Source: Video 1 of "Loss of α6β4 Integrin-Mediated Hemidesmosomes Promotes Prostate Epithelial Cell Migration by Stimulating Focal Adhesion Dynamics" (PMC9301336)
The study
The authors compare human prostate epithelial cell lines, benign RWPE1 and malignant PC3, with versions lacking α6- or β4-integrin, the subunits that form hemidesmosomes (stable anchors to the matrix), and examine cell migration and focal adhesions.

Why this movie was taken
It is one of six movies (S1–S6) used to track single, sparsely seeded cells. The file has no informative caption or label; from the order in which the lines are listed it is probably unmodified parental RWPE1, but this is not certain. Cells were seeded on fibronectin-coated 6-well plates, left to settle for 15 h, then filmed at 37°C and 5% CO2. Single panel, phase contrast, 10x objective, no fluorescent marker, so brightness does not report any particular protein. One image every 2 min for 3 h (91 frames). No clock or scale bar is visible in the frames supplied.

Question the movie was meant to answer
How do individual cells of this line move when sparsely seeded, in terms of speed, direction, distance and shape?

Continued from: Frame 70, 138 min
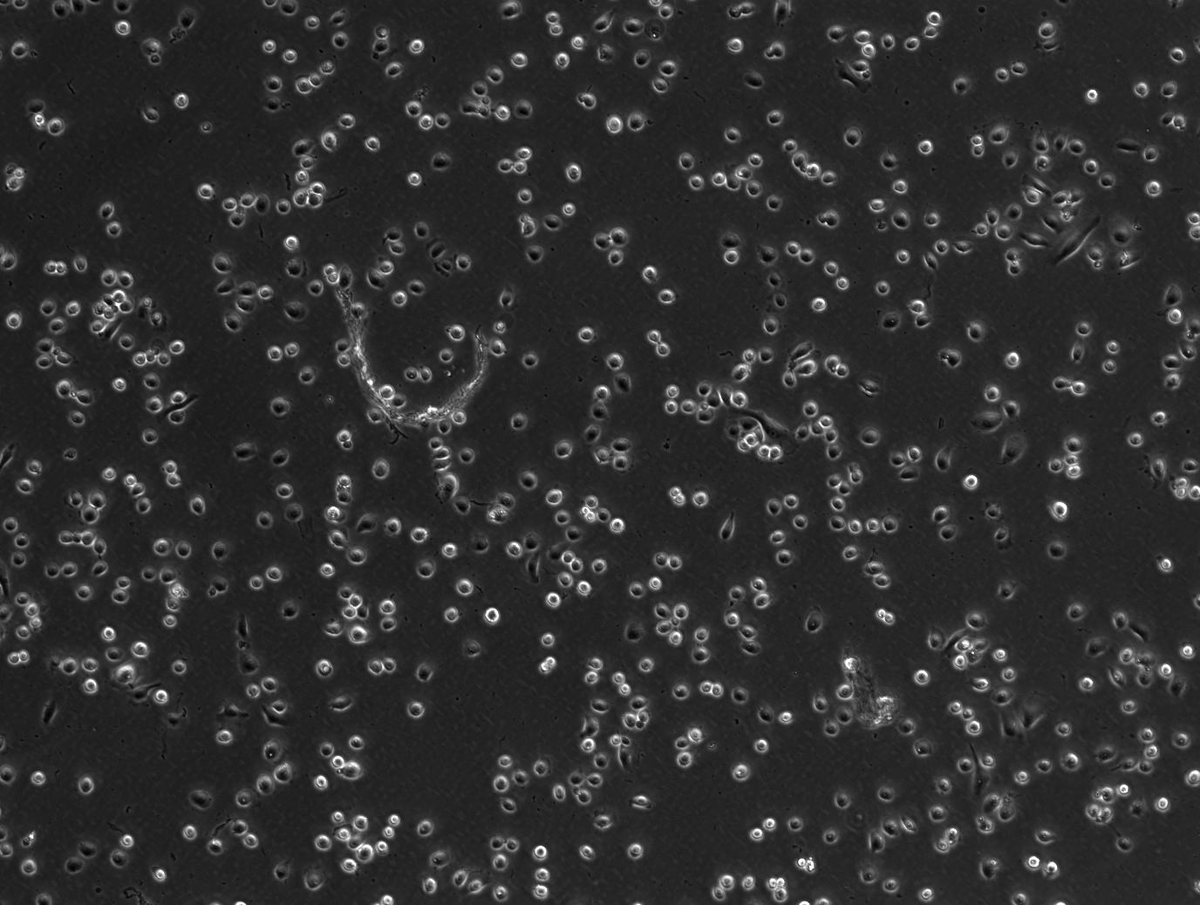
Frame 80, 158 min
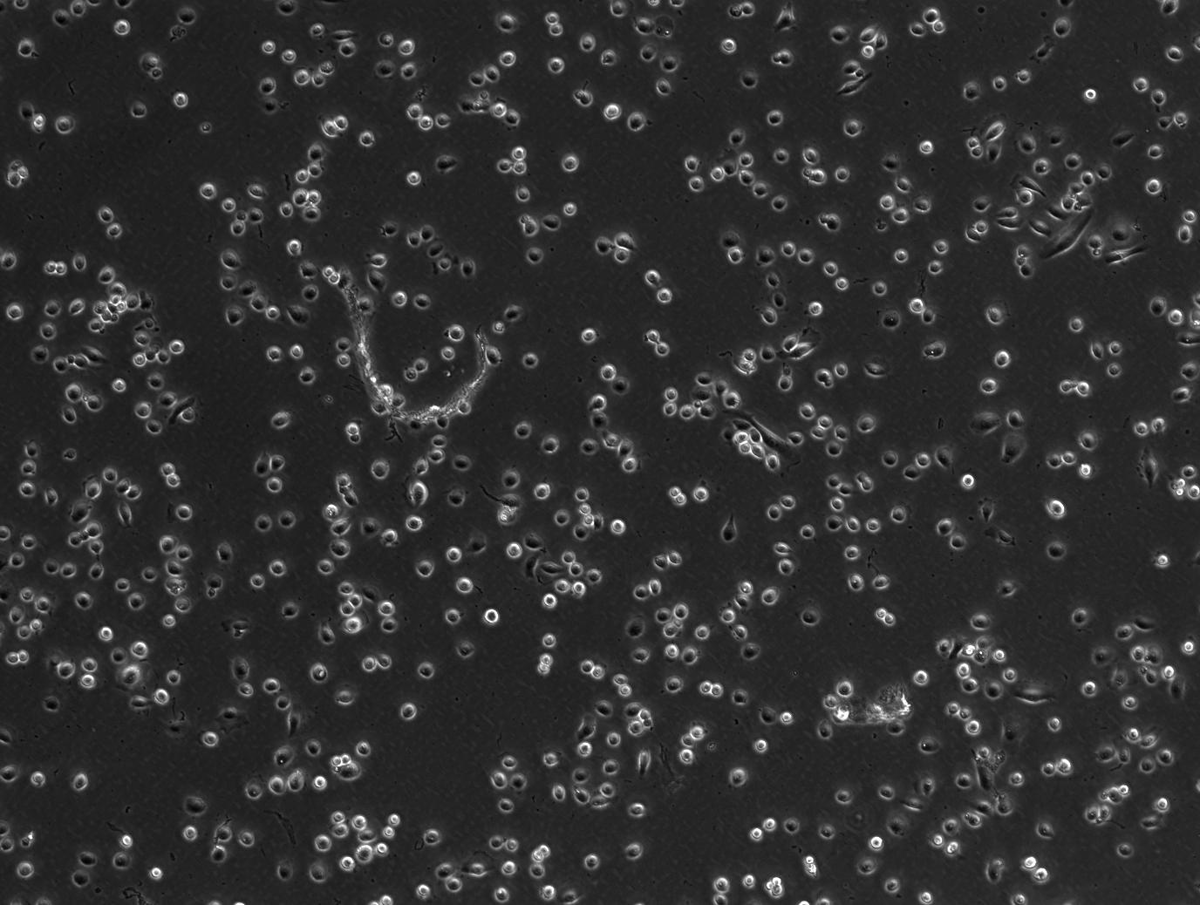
At lower right, a flat cell completes a change of axis and crawls off broadside. The right-hand spindle's body moves up into the thin sheet it had spread, becomes a lens lying across its old axis by 144 min, and by 158 min has travelled about one and a quarter body widths at right angles to its length. A broad, fine-edged margin stays on the side it moves toward, with a sharp straight edge behind. This fits a crescent-shaped crawling cell with a wide lamellipodium in front and a contracting rear, so its long axis does not mark its direction. Its former partner stays behind as a faint, flat cell.

Just below, the long upright spindle shortens somewhat and tilts but persists through 158 min; a granular clump drifting across it late in the interval makes it look ragged. In the upper-right group, a ragged cell elongates roughly parallel to its spindle neighbour, perhaps guided by contact. Two ragged cells left of the right edge keep changing outline but barely travel, and the pointed cell near the centre stays put.

Low in the centre, another bright round cell cleaves at about 152 to 156 min. The fibrous clump pivots by about a quarter turn, probably moved by flow while partly tethered; nearby cells are not swept along.

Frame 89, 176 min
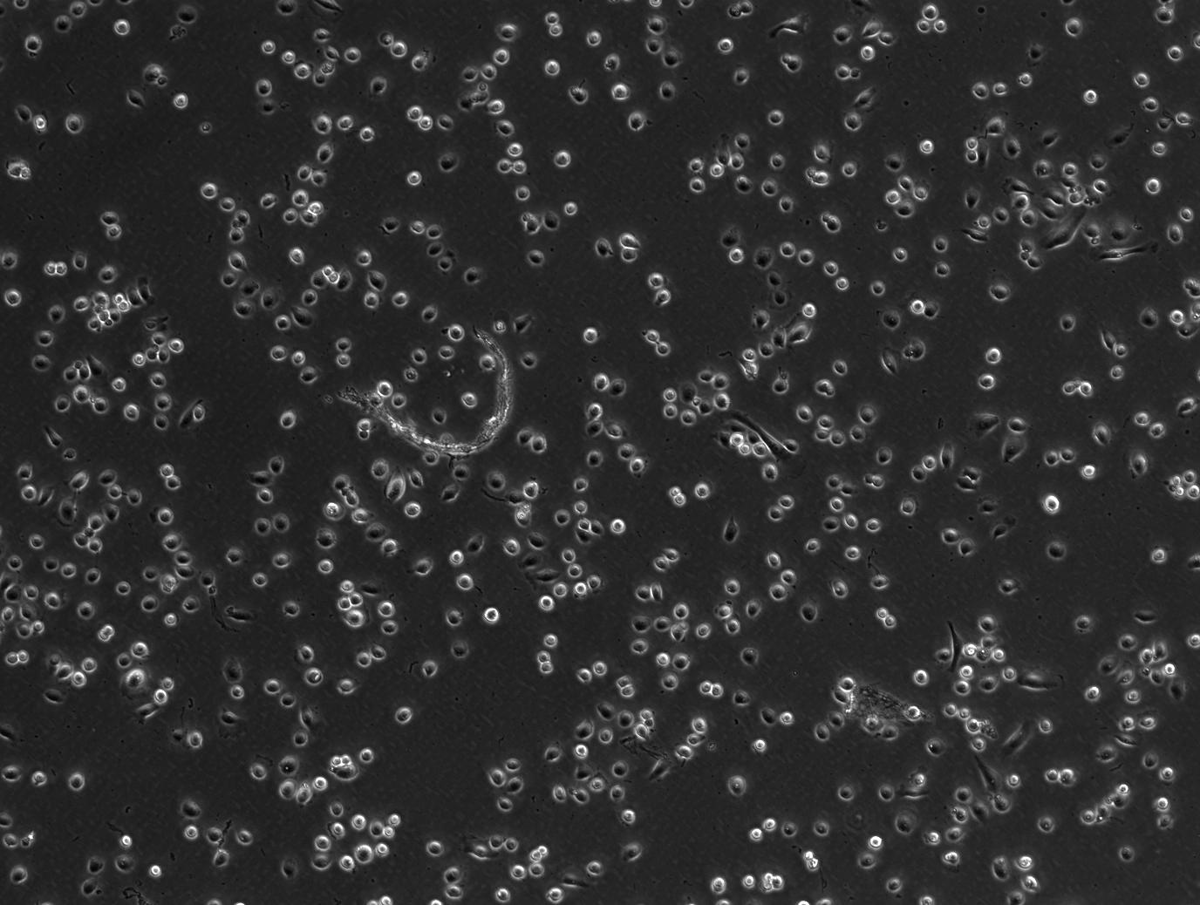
Cells go on cycling between retracted and stretched states, while most creep by about a third of a body width. At lower left, a ragged cell draws out into a narrow spindle by about 164 to 168 min and keeps that form, probably because protrusions gripped at opposite ends while actomyosin tension straightened the body. A thread that reaches it at the end drifted in and is not its protrusion.

At lower right, the faint flat cell left between the lens and the upright spindle narrows and lengthens obliquely from about 166 min, becoming a spindle by 176 min, so a well-spread cell can elongate without first rounding. The upright spindle below it persists, tilted, and the lens moves slowly onward, broad margin first. A second dark spindle appears in the cluster above by about 168 min. The pointed cell near the centre and the two ragged cells left of the right edge still barely travel.

Right of centre, a bright round cell cleaves at about 162 to 164 min, and its daughters are already dark and flat by about 174 min. On the left, another begins to pinch at 176 min. The curved band swings abruptly between 160 and 164 min, then rests; its speed points to flow, and most cells in its path stay attached. Over nearly three hours, shape has been a poor guide to displacement: some spindles stayed put while many compact ovals travelled.

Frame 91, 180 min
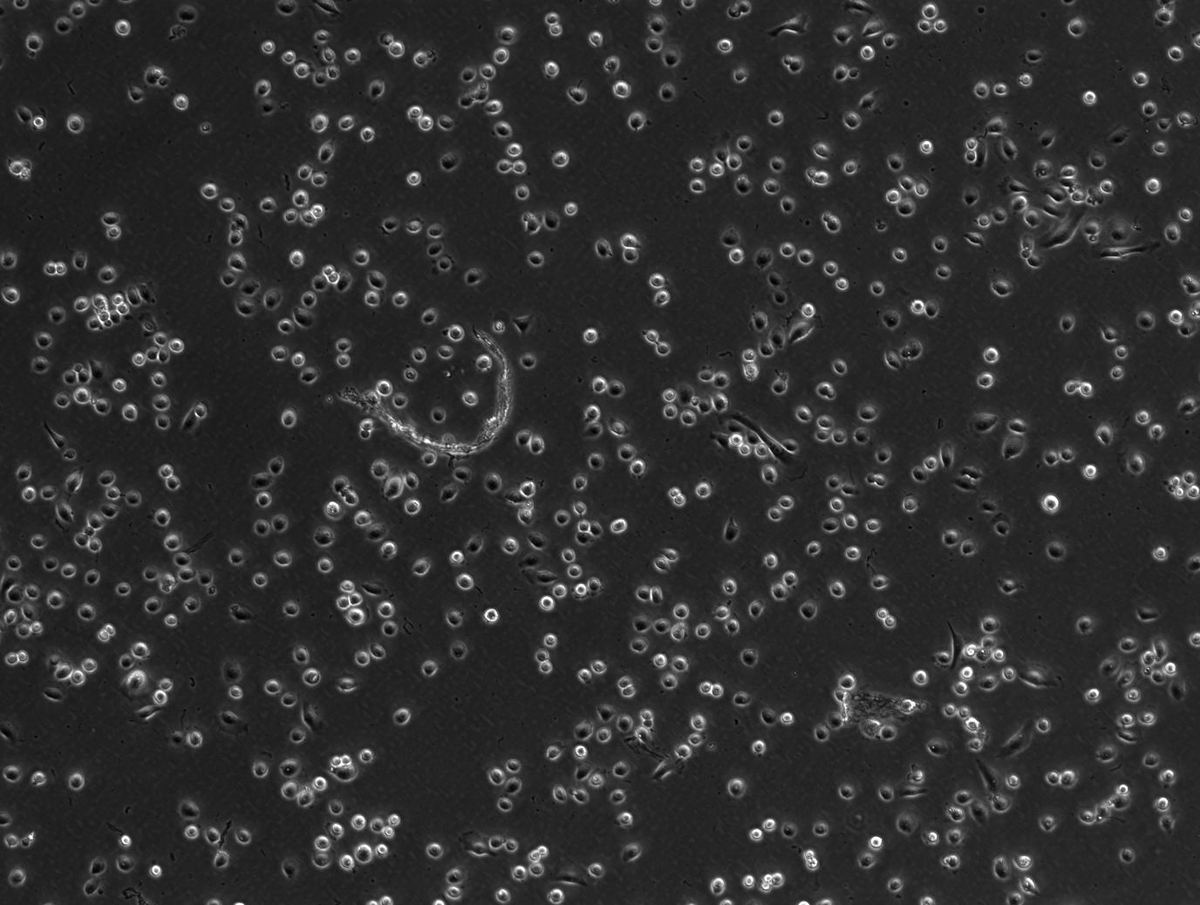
Over these last 4 min the cells hold their sites and mostly their shapes, moving about a tenth of a body width, as expected if protrusion and contraction take many minutes to move an adherent cell. The spindles right of centre, the lens-shaped cell at lower right and the pointed cell near the centre all persist, probably held between adhesions at their ends. At lower left, the thread that had touched the flattened cell shifts well away while the cell stays put, confirming that it was drifting debris. On the left, the round cell that was pinching at 176 min is now two touching daughters. Beside the band's upper end, a small dark cell looks more angular, too slight a change to call migration.

Across 3 h these small steps add up. The cells resist being swept away yet crawl: half of those followed from start to finish end more than about two body widths from where they began, with no shared direction, while about a fifth have barely moved. At least thirteen divide. Neighbour contact is common despite sparse seeding and may restrict some paths. How far α6β4 restrains this crawling requires comparison with the knockout lines, since phase contrast shows neither hemidesmosomes nor focal adhesions.

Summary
The cells probably crawl on fibronectin by pushing out protrusions, gripping with integrins, pulling with actomyosin and releasing the rear; those molecular roles come from other work. Most move slowly: a typical cell shifts a third of a body width in 20 min, so neighbours look fixed over short spans, but half of those followed for 3 h end about two or more body widths away. Debris drifting past does not sweep them along, so this is crawling rather than transport by flow.

One ragged cell, its lamella in front, covered five to six body widths between 22 and 82 min. Two compact cells met, overlapped and slid past each other between about 26 and 82 min. At lower right a spindle retracted, spread a thin sheet sideways and, from 140 min, crawled broadside as a lens. Other cells switched between compact, flat and spindle forms with little travel.

The population is also dividing: at least thirteen bright round cells cleaved. One on the left rounded by 40 min, cleaved at 118 to 122 min, and its daughters flattened by about 138 min.

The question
Largely answered, in relative units. Motility is mixed: of 248 cells followed throughout, a quarter moved less than about 0.7 body widths and a quarter more than about 3.4. Net shift is typically somewhat under one body width per hour, and the path about one. Paths are persistent: squared displacement grows faster than in a random walk between 8 and 64 min, and net distance is typically about 0.7 of path length. Directions cancel across the field, so nothing steers the population. Compact ovals do much of the travelling, and spindles are a minority. Cells lost in clusters are under-represented, and absolute speed needs a scale. Followed in the same way, cells in companion films S2 and S4 had net shifts of about 0.6 and 0.2 of this film's, but the lines are unlabelled, so integrin dependence cannot be read from that. In normal tissue, α6β4 bound to laminin-332 builds hemidesmosomes and inhibits movement (PMC9818203).

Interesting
First, about thirty bright cells, some in pairs and one just left of centre, stay bright and fixed for all 3 h. Ordinary mitosis here lets cells cleave and respread, sometimes within 12 min, so the fixed ones may be arrested, dying or poorly spread. One at the lower edge changes outline violently from about 100 min on, as blebbing cells do. I am confident they are immobile, unsure why. A viability dye, caspase reporter and DNA label would separate them, and excluding them would raise the average speed.

Second, cells repeatedly occupy chains and small clusters as arrangements change. Some of the tight pairs are daughters; otherwise cells may hold one another through cadherins, or crowding may suffice. The pair that slid past each other argues against obligatory turning away on contact. My confidence is moderate to low. Tracking labelled nuclei against randomised paths, then blocking E-cadherin or lowering density, would test it.

Third, shape and travel are uncoupled: the pointed cell near the centre stays put, while the lens-shaped cell moves at right angles to its length. Balanced adhesion at both ends could explain the first, and a broad lamella the second. I am fairly sure of the uncoupling, not the cause. Paxillin and actin imaging with traction force microscopy, plus mild myosin inhibition, would show where each cell pulls.

